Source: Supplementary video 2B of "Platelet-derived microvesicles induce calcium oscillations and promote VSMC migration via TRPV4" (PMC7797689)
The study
The authors collect microvesicles (PMVs) released by collagen I-activated rat platelets, add them to cultured vascular smooth muscle cells (VSMCs) from rat thoracic aorta, and examine calcium signalling and cell migration.

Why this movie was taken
It belongs to a pair comparing PMVs with plain medium (DMEM), filmed before and after addition. The supplement lists B as the DMEM control; the main text cites the pair without assigning letters, and video letters elsewhere in the paper are not always consistent, so the treatment is not fully certain. Cells carry a cytoplasmic ECFP/YPet FRET calcium biosensor, delivered by adenovirus, and were serum-starved for 6 h. Single panel: a heat map of the FRET/ECFP ratio; hot colours (red) mean high ratio and calcium, cold colours (blue) low. Widefield CCD imaging; the methods give 30-s intervals. No clock, scale bar or mark of the addition is visible in the supplied frames.

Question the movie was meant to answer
How does the cytoplasmic calcium signal of a VSMC behave over time, before and after the addition?

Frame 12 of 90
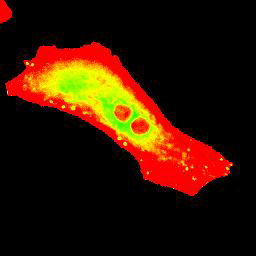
This cultured aortic smooth muscle cell switches from a low to a very high reading of its cytoplasmic calcium sensor, in which calcium binding increases energy transfer from ECFP to YPet. Through the eleven opening frames its centre sits near one-fifth of the ratio scale. At frame 12 the centre reads about four-fifths, the margins and narrow end saturate, and the visible neighbour saturates too. Agonists can raise calcium through store release and channel entry, and two cells jumping together in one interval suggests a stimulus reaching the whole dish. The addition therefore probably falls at this step, although nothing marks it. PMVs could do this; plain medium might also, because routine medium changes can make cultured cells release ATP and activate purinoceptors (PMC5610203).

The low opening is doubtful as the state before the rise. Frame 11 is the same image as frame 9, and at frame 12 two round compartments jump about half their diameter toward the narrow end within a nearly fixed outline, which is surprising for 30 s. The true starting level is therefore uncertain, and saturation hides the peak.

The spread shape and angular margins suggest firm adhesion. The saturated periphery is thin, so background may exaggerate it. The two round compartments could be vacuoles or paired nuclei; low-ratio puncta are probably vesicles.

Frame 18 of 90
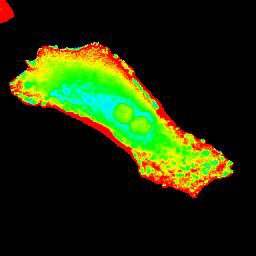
The cell is coming down from its high calcium reading, gradually at first and then with a sharper drop between frames 16 and 17, all within about 3 min at the stated interval. The centre falls from about four-fifths of the scale to just over half. Calcium extrusion and sarcoplasmic reticulum uptake are probably outpacing entry and release, as in recovery from a stimulated rise. The abrupt step has no visible cause; a focus or background change could add to it. The neighbour's edge stays saturated, so a fall there could be hidden.

The two round compartments decline along with the cytoplasm but stay above it. That fits paired nuclei exchanging calcium through their pores, or vacuoles sandwiched by cytoplasm.

Low-ratio spots enlarge and multiply at the narrow end from frame 13 on, before the sharp drop, and beads come to bulge from formerly smooth margins while the opposite tip withdraws slightly. My vesicle reading therefore looks incomplete: some are probably membrane blebs or ruffles, perhaps because high calcium drives actomyosin contraction of the cortex. In colorectal carcinoma cells, expanding blebs carry raised calcium (PMC7817837); these beads read low, so their local thickness probably dominates their ratio.

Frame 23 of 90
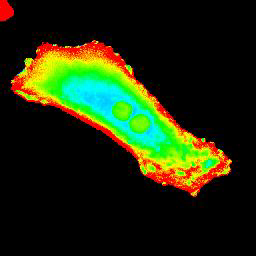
The cell's calcium reading no longer falls everywhere: over about 2.5 min the perinuclear cytoplasm drifts lower and more uniform, while the broad end and much of the narrow end read higher. Continued pumping could lower central calcium, but uniform bleaching or extrusion alone would not raise the periphery. Local calcium entry there is possible; thinning cytoplasm that gives background more weight in the ratio is probably at least as important.

The cell surface is also calming. Low-ratio spots at the broad tip flatten and vanish, and many at the narrow end disappear, leaving fewer, larger patches, while a few marginal beads persist. In other cells, blebs and ruffles resolve within minutes as cortical actin rebuilds and pulls the membrane in, which fits better than stable acidic vesicles. These spots turn high-ratio as they flatten, supporting the thickness explanation.

The paired round compartments change little as the surrounding cytoplasm drops, so their identity remains open. Nothing here resembles a whole-cell calcium spike.

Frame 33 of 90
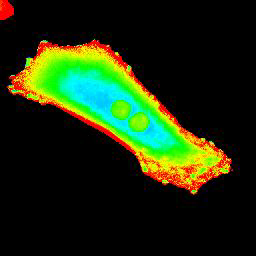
The cell settles toward a lower reading at its edges while its centre holds nearly steady, over about 5 min at the stated interval. Cytoplasm at the broad end briefly reads higher near frame 26, then declines through frame 31 and stays lower, so the peripheral rise I noted earlier was not sustained. Calcium clearance could contribute, but calcium diffusing through the cytoplasm would probably alter the centre and the paired round compartments too, and these barely change. The neighbour's edge also just begins to leave saturation at frame 33, hinting at a shared cause. Changing background, which weighs most in thin, dim regions, or bleaching is therefore at least as likely as calcium extrusion.

The narrow end keeps smoothing: its largest low-ratio patch fades into the surrounding cytoplasm, probably as a ruffle or bleb flattens. Small marginal beads persist, and the outline is largely kept, arguing against strong contraction. No whole-cell calcium spike appears.

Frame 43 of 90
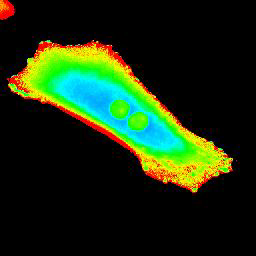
The cell's sensor reading drifts down as a whole over about 5 min. The central low-calcium zone deepens and widens mostly by frame 38, then roughly levels off, while the paired round compartments fall with it and the neighbour's edge moves further out of saturation. If this is calcium, pumping out of the cell and into the sarcoplasmic reticulum is slightly exceeding entry and leak, a slow tail to the earlier recovery, and paired nuclei would follow the cytoplasm through their pores. Gradual YPet bleaching or background drift could produce the same parallel fall in both cells. Bleaching is not inevitable with this sensor, though: another smooth muscle cell filmed in this study keeps a nearly level ratio through 90 frames, although its exposure may have differed.

Beads along one long side mostly disappear and the outline barely moves, suggesting a settled cortex without marked contraction. Coarse patches at the narrow end blur at frame 38 and sharpen at frame 40, probably from focus, so they are poor evidence for local calcium signals. No calcium spike appears.

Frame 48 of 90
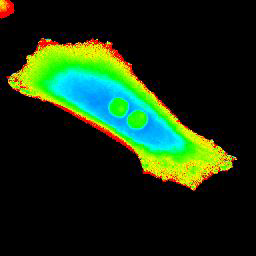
The cell continues its slow decline, with only a slight net fall over about 2.5 min. The central low-ratio zone deepens at frame 44, partly recovers by frame 47 and dips again, so those swings are probably flicker rather than calcium oscillations. The net drift shows better in the paired round compartments, the narrow end and the broad tip, which all read a little lower, and in the neighbour, whose visible edge also leaves saturation slightly more. Slow calcium clearance in both cells would do this, and so would bleaching or background drift. Because the reading is still sinking, it gives no sign of a settled resting level yet.

The outline and long margins hold, so the cell is neither contracting nor visibly migrating; its small displacement is shared with the neighbour and is stage drift. One corner of the narrow end extends a fine point by frames 47 and 48, perhaps a new protrusion, or thin membrane becoming just detectable. No further calcium rise appears here.

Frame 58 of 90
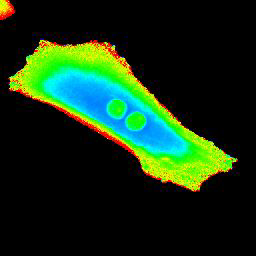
The cell's sensor reading keeps edging down over about 5 min, without any calcium spike. The central low-ratio zone spreads toward both ends, the narrow end reads lower, and the paired round compartments fall slightly. Most of the central fall comes in one step at frame 55, when the margins read higher and slightly more thin membrane becomes detectable. Calcium changing in opposite directions in centre and rim within 30 s is unlikely, so a background or focus shift probably explains that step and the broad end's dip at frame 53 and rebound by frames 55 and 56. Slow pumping may still lower calcium underneath, and the neighbour again shows a little less saturation.

The cell edge is remodelling modestly. The broad tip becomes blunter and draws in slightly, while the narrow end's margin smooths into a concave arc between two corners. In other adherent cells, such arcs form where cortical tension pulls membrane inward between anchored adhesions, which is probably happening here. The fine point at one corner persists, favouring a real extension or anchored tip over a detection artefact, but the cell is not visibly migrating.

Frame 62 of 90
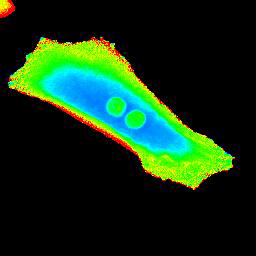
The cell's sensor reading barely moves, and over about 2 min at the stated interval no calcium spike or wave appears. The central cytoplasm changes little, whereas the broad and narrow ends finish slightly lower. A real fall in calcium should also reach the centre by diffusion, so background or detection noise in these thin, dim regions explains the difference at least as well as local extrusion. One corner of the narrow end jumps to the top of the scale at frame 61 and is back by frame 62. With no spread into adjoining cytoplasm, that is probably noise rather than local calcium entry.

The fine point on the other narrow-end corner looks shorter and blunter by frames 61 and 62. It may be a small protrusion drawing back, or thin membrane slipping below detection, so it no longer supports a lasting extension. The remaining outline holds, suggesting stable adhesions and no strong contraction or migration.

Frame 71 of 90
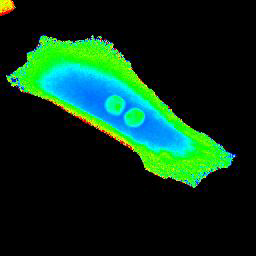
The cell's sensor reading falls further over about 4.5 min, again without a calcium spike. The centre and the paired round compartments decline slightly, mostly from frame 67 on. The edges change far more: between frames 69 and 71 much of the margin at both ends flips from high ratio to a speckle of very low values. Calcium extrusion would hardly drive the thinnest cytoplasm to the bottom of the scale while its neighbouring cytoplasm shifts little, so faint signal and background probably dominate there. The neighbour also loses saturation, again fitting bleaching or background drift, though slow calcium clearance remains possible.

One narrow-end corner flashes to the top of the scale at frames 63 and 69 without spreading, which supports noise over local calcium entry. The fine point on the other corner is visible again from frame 63, so it had probably slipped below detection rather than retracted. The outline otherwise holds, with no clear contraction or migration.

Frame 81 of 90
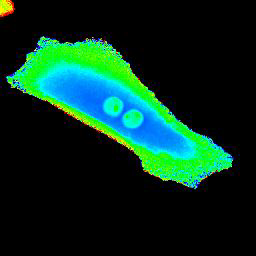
The cell keeps drifting toward a lower sensor reading over about 5 min, still without a whole-cell calcium spike or wave. The central low-ratio zone deepens slightly and the paired round compartments fall with it, while the long, high-ratio margin loses much of its saturation after a brief upswing at frame 73. Slow calcium clearance could do this, and so could bleaching or background drift. Low-value speckle at the narrow end thickens at frame 75, partly clears at frame 77 as margins at both ends read higher, and returns at frame 78. The centre hardly follows, so thin cytoplasm probably gives too little sensor signal there for a reliable ratio.

Small higher-ratio bodies stand out inside the round compartments: one in the first holds its position, and two in the second become clear by frame 81. These are probably nucleoli, dense bodies that could exclude sensor and so shift the local ratio without any calcium difference. That favours paired nuclei in a binucleate cell over my vacuole alternative. The outline is largely kept, so the cell is neither clearly contracting nor migrating.

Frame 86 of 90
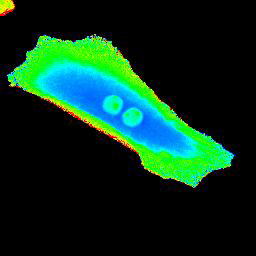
The cell holds its low central reading for another 2.5 min or so, with no calcium spike or wave. These images also recur elsewhere in the file: frames 82 to 86 are the same pictures, noise included, as opening frames 10 and 1 to 4. They most likely belong here, because the nuclei continue their slow drift smoothly from frame 81, whereas they jumped between frames 11 and 12. The low opening therefore probably shows this cell late in its recovery rather than before its rise. The perinuclear cytoplasm and paired nuclei barely change, so calcium entry, leak and removal may be nearly balanced, but no independent baseline shows whether this is rest.

The edges behave differently. Through frame 85 the narrow end stays speckled with very low values, then at frame 86 both long margins read higher and much of the speckle at both ends clears. Calcium entering along the whole perimeter should also raise the nearby centre by diffusion within 30 s, and it barely does. A shift in background or detection, which weighs most in thin cytoplasm, is more likely.

The small bodies inside the nuclei keep their positions, consistent with nucleoli. The corners and concave margin also persist, so adhesions probably remain anchored, without clear contraction or migration.

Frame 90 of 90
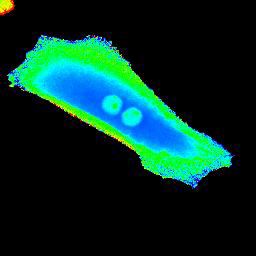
The cell ends with its central cytoplasm at the same low reading, while the edges lose the rise seen at frame 86. That rise fades over about 2 min, with low-value speckle thickening at both ends mostly by frames 89 and 90. Calcium entry followed by extrusion could decay this slowly, but the centre never followed, so changing background over thin, dim cytoplasm remains likelier. The paired nuclei read slightly lower, continuing the slow drift.

The corners and concave margin stay in place, so the cell probably remains firmly anchored without marked contraction or migration. Frames 87 to 90 repeat opening frames 5 to 8 exactly, so the apparent return to the starting level is not evidence of recovery to baseline.

Across the file, the main event is the whole-cell jump to a high reading at frame 12, shared by the neighbour, followed by a fast fall over about 4 min and a slow one over the next half hour. No second spike or wave follows. Such a jump is not what an inert medium control should show. PMVs, mechanical stimulation during addition, or an interruption between images could account for it, and the treatment stays unresolved.

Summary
Smooth muscle cells keep cytosolic calcium low by extrusion and sarcoplasmic reticulum uptake. Store release and channel entry raise it, driving contraction and guiding migration. This cell reads low in frames 1–11, then jumps at frame 12 (about 6 min at the stated 30-s interval) from about one-fifth to four-fifths of the ratio scale in its centre, with margins saturated and the neighbour rising too. It then recovers: fast until about frame 20, with the sharpest step at frames 16–17, and slowly until frame 90. Membrane beads, probably blebs or ruffles, multiply from frame 13 and mostly flatten over the next 10 min or so.

The low opening is not an independent baseline. Frames 1–8 are the same images as frames 83–90, frame 10 is frame 82, and frame 9 is repeated as frame 11. They most likely show the cell late in recovery, because nuclear position runs smoothly from frame 81 into these images but jumps between frames 11 and 12.

The slow decline could be calcium clearance, bleaching or background drift. Another cell in this study stays nearly level through 90 frames, so bleaching is not inevitable, though exposure may have differed. Thin edges swing while the centre barely changes, so they are poor calcium evidence. The corners stayed anchored, and the cell neither contracted strongly nor migrated.

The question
The movie answers the question partly. As filed, it shows a whole-cell rise between frames 11 and 12 and recovery without a second spike or oscillation in the centre (compare frames 11, 12, 20, 33, 58 and 90). About half the central fall from frame 12 is complete by roughly frame 25. The addition is unmarked but probably belongs at this step.

It does not establish how far calcium rose or whether it returned to baseline, because the opening repeats late images and saturation hides the peak. A large rise is unexpected for an inert medium control. The companion video 2A also rises in one interval (frames 3–4) and falls back, so having a rise does not tell the two treatments apart. PMVs, a label exchange, or mechanical ATP release during medium handling, as known in other cultures (PMC5610203), remain possible. The original image series with acquisition times and the logged addition would settle this.

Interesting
1. The paired nuclei shift together toward the broad end by roughly half a nuclear diameter between frames 12 and 90, including about a third of a diameter after frame 33, while the cell's corners hold nearly still. Cytoskeletal pulling may reposition them before polarisation. I am fairly sure of the shift, not the cause. Label nuclei and membrane, then disrupt microtubules, actomyosin or nuclear–cytoskeletal links.

2. Surface beads multiply just after the high reading appears and later flatten. Calcium-driven cortical contraction, or mechanical or osmotic stress from liquid addition, could briefly weaken the cortex. I am moderately sure they are blebs or ruffles and unsure of the trigger. Image actin and membrane during a logged mock addition, with and without myosin inhibition or calcium chelation.

3. The cell is probably binucleate, with internal bodies resembling nucleoli, one already visible by frame 71. This could reflect failed cytokinesis or cell fusion, and might alter calcium handling. The nuclei's persistently higher ratio may reflect sparse sensor rather than calcium. Confidence is moderate for binucleation and low for function. Stain DNA and nucleoli, and calibrate the ratio with ionomycin and EGTA.

